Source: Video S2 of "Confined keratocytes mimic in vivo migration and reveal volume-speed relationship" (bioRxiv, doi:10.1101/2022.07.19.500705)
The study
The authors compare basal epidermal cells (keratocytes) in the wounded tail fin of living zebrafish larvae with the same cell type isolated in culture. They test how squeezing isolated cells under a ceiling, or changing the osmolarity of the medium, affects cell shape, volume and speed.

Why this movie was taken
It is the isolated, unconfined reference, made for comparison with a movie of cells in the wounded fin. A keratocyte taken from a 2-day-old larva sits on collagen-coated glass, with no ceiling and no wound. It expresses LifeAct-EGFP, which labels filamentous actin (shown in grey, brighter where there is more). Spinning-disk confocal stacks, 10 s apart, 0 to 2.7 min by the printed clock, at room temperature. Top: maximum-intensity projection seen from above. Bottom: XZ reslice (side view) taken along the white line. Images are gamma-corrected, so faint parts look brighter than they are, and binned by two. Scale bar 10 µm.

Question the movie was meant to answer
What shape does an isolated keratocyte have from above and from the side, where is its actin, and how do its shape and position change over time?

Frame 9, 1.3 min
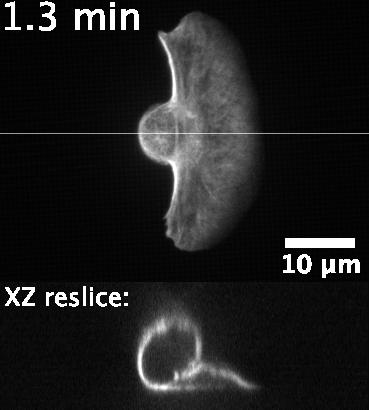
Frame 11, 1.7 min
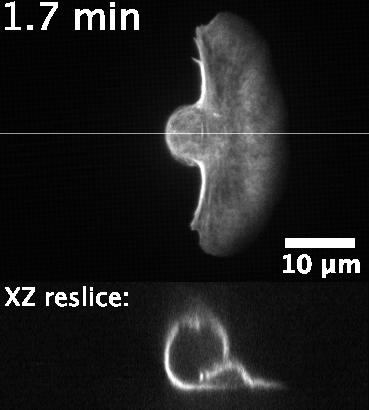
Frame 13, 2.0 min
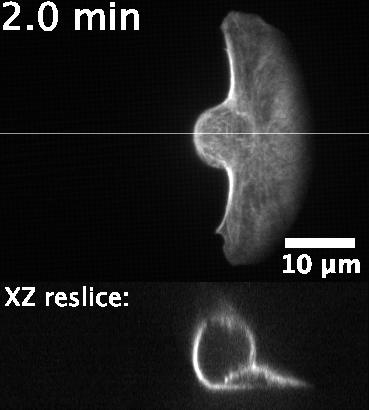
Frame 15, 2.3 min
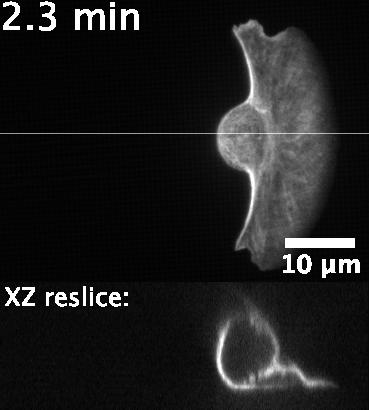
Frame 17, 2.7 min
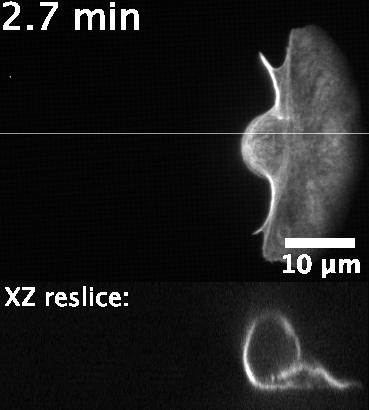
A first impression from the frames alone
A new rear bundle appears ahead of the old one before the old corner has been absorbed. Seen: an indentation starts on this wing's lateral edge at about 2.2 min, deepens at 2.3 to 2.5 min, and the corner becomes a long spike at 2.7 min. By then a straight actin line runs from behind the notch to the third transverse band under the body front, and a similar line enters the other wing. Inference: the cell may define its next rear margin several micrometres inside the old one and then discard the strip behind it, so rear retraction would be stepwise bundle replacement as well as continuous sliding. The line may alternatively form as a result of the release, since both become clear together.

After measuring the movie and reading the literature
Crawling cell's rear corners advance by jumps
In this one crawling fish skin cell, the outer ends of the rear edge stall and then jump forward, and in the largest jump an actin line reaching the front of the cell body becomes the new outer edge, but the movie does not show that such a line is there first or decides where the edge will land.

The first reader proposed that this crawling keratocyte builds its next rear edge inside the old one and then discards the strip behind it. The test that matters, whether the inner actin line is there before the edge moves to it, came out against that idea as far as this movie can tell. In 0 of 12 outer-edge jump intervals did the landing place carry an outstanding line in the frame before. Adhesions and myosin are not labelled, so cause cannot be tested.

What was seen is real. In the upper wing the side of the lamella dents from frame 14, reaching nearly 6 um by frame 17. The floor of the dent hardly moves over the glass while the front goes on about 5 um. The old corner is left as a spike, and a straight actin line stands 2.5 um ahead of the old bundle, running on to the front of the body. Its outermost part is already the cell's edge. A matching line in the other wing is visible by eye, but my trace lost it.

Counting adds something. The outer rear edge jumped at least 2.5 um in 10 s in 3 of 10 intervals in the upper wing and 9 of 16 in the lower. Moving the whole outline rigidly with the cell gives no such outer steps. Closer to the body the upper edge slid almost evenly (1 of 10), but the lower one also jumped in 5 of 16. So the edge is jerkier at the tips, most clearly in the upper wing; it is not simply stepwise outside and smooth inside.

A faint line can be followed back to frame 13, but equally good lines occur in earlier windows. A band at the body front is already clear at frames 15 and 16, so a transverse fibre belonging to the body may be involved. Two earlier spike sites show no visible residue, which argues against discarding. I prefer corner release, inward bowing of the tensed edge, and actin drawn straight along the new margin. That is inference, at about 0.6.

The source paper shows the notch in Fig. 1B, partly under the time label; I found no discussion of it in the passages read, the other figures or the supplement. The nearest paper opened describes ventral stress fibres that thicken, move back and detach at the rear. This is one cell and one large event of that known kind. Faster imaging of actin with an adhesion marker would settle the order.

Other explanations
1. Pre-built margin (first reader's reading): the inner bundle exists first and sets the next edge; the strip behind is discarded. For: in rows 55-85 a faint ridge can be followed at x=259, 263-266, 272, 277, 288 in frames 13-17. Against: frames 13-16 path score 8.0, versus 7.8-9.6 in windows starting at frames 1-7; 0 of 12 landing sites outstanding beforehand. An apparent earlier match (line at x=200 in frame 10, edge at 202 in frame 11) does not hold up: percentiles there are 0.10-0.45. No visible residue at 2 of 2 earlier spike sites measured, so 'discard' is unsupported. About 0.1.
2. Newly ventral transverse stress fibre of the rolling body (published kind), present independently of the notch. For: the line runs under the body front, ridge 12-14 there also at frames 15-16, before it is clear in the wing. That supports an earlier body-front band, not an earlier wing line; depth is unresolved. About 0.2.
3. Fold or cortex seen in projection instead of a bundle. Not excluded without z-slices. About 0.1.
4. Imaging or whole-cell-drift artefact. Rigid shift produces no outer jumps. Below 0.02.

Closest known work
Nearest, opened: PMC12582641 (keratocyte review). Ventral stress fibres joining left and right adhesions thicken as they move back and detach at the posterior end, repeatedly. Same: successive transverse fibres and release at the rear ends. Left as new: a count of outer-margin jumps and one lateral notch whose new edge is continuous with a line to the body front, in one zebrafish cell.
PMC6050267 (opened): transverse stress fibres rotate; ventrally they advance at almost the rear's speed in fast cells. Differs: body only in the parts read.
PMC3086868 (opened, keyword passages): large adhesions and bundled filaments at the trailing edge; oscillation reported at the leading edge.
PMC5039689 (opened, keyword passages): contractile fibres beside the body control rear retraction; load-and-fail discussed. No live bundle succession found.
PMC4714978 (abstract only): arcs fuse into ventral stress fibres in other cells.
Svitkina 1997 and Anderson 1996 were seen only as citations, not opened, and could already describe this.

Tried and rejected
Line before release: path search and landing-site test both failed to separate it from background. Limits of the landing test: neighbouring rows are not independent, the sampled strip can reach the cell edge, and the scale bar restricts lower-wing controls at frames 14-17.
'Outer jumps, inner smooth' was narrowed: lower inner rows jump in 5 of 16 intervals. A -246 px upper-inner step in a check was an edge-detection failure; it is absent in a check, which limits the search to near the cell and the upper rows to frames 7-17.
Row-averaged peaks were too noisy. The tracer lost the line in the lower wing at frame 17 and jumped to the old rear bundle at frame 16. Upper-tip values before frame 7 were discarded because of the clock text.

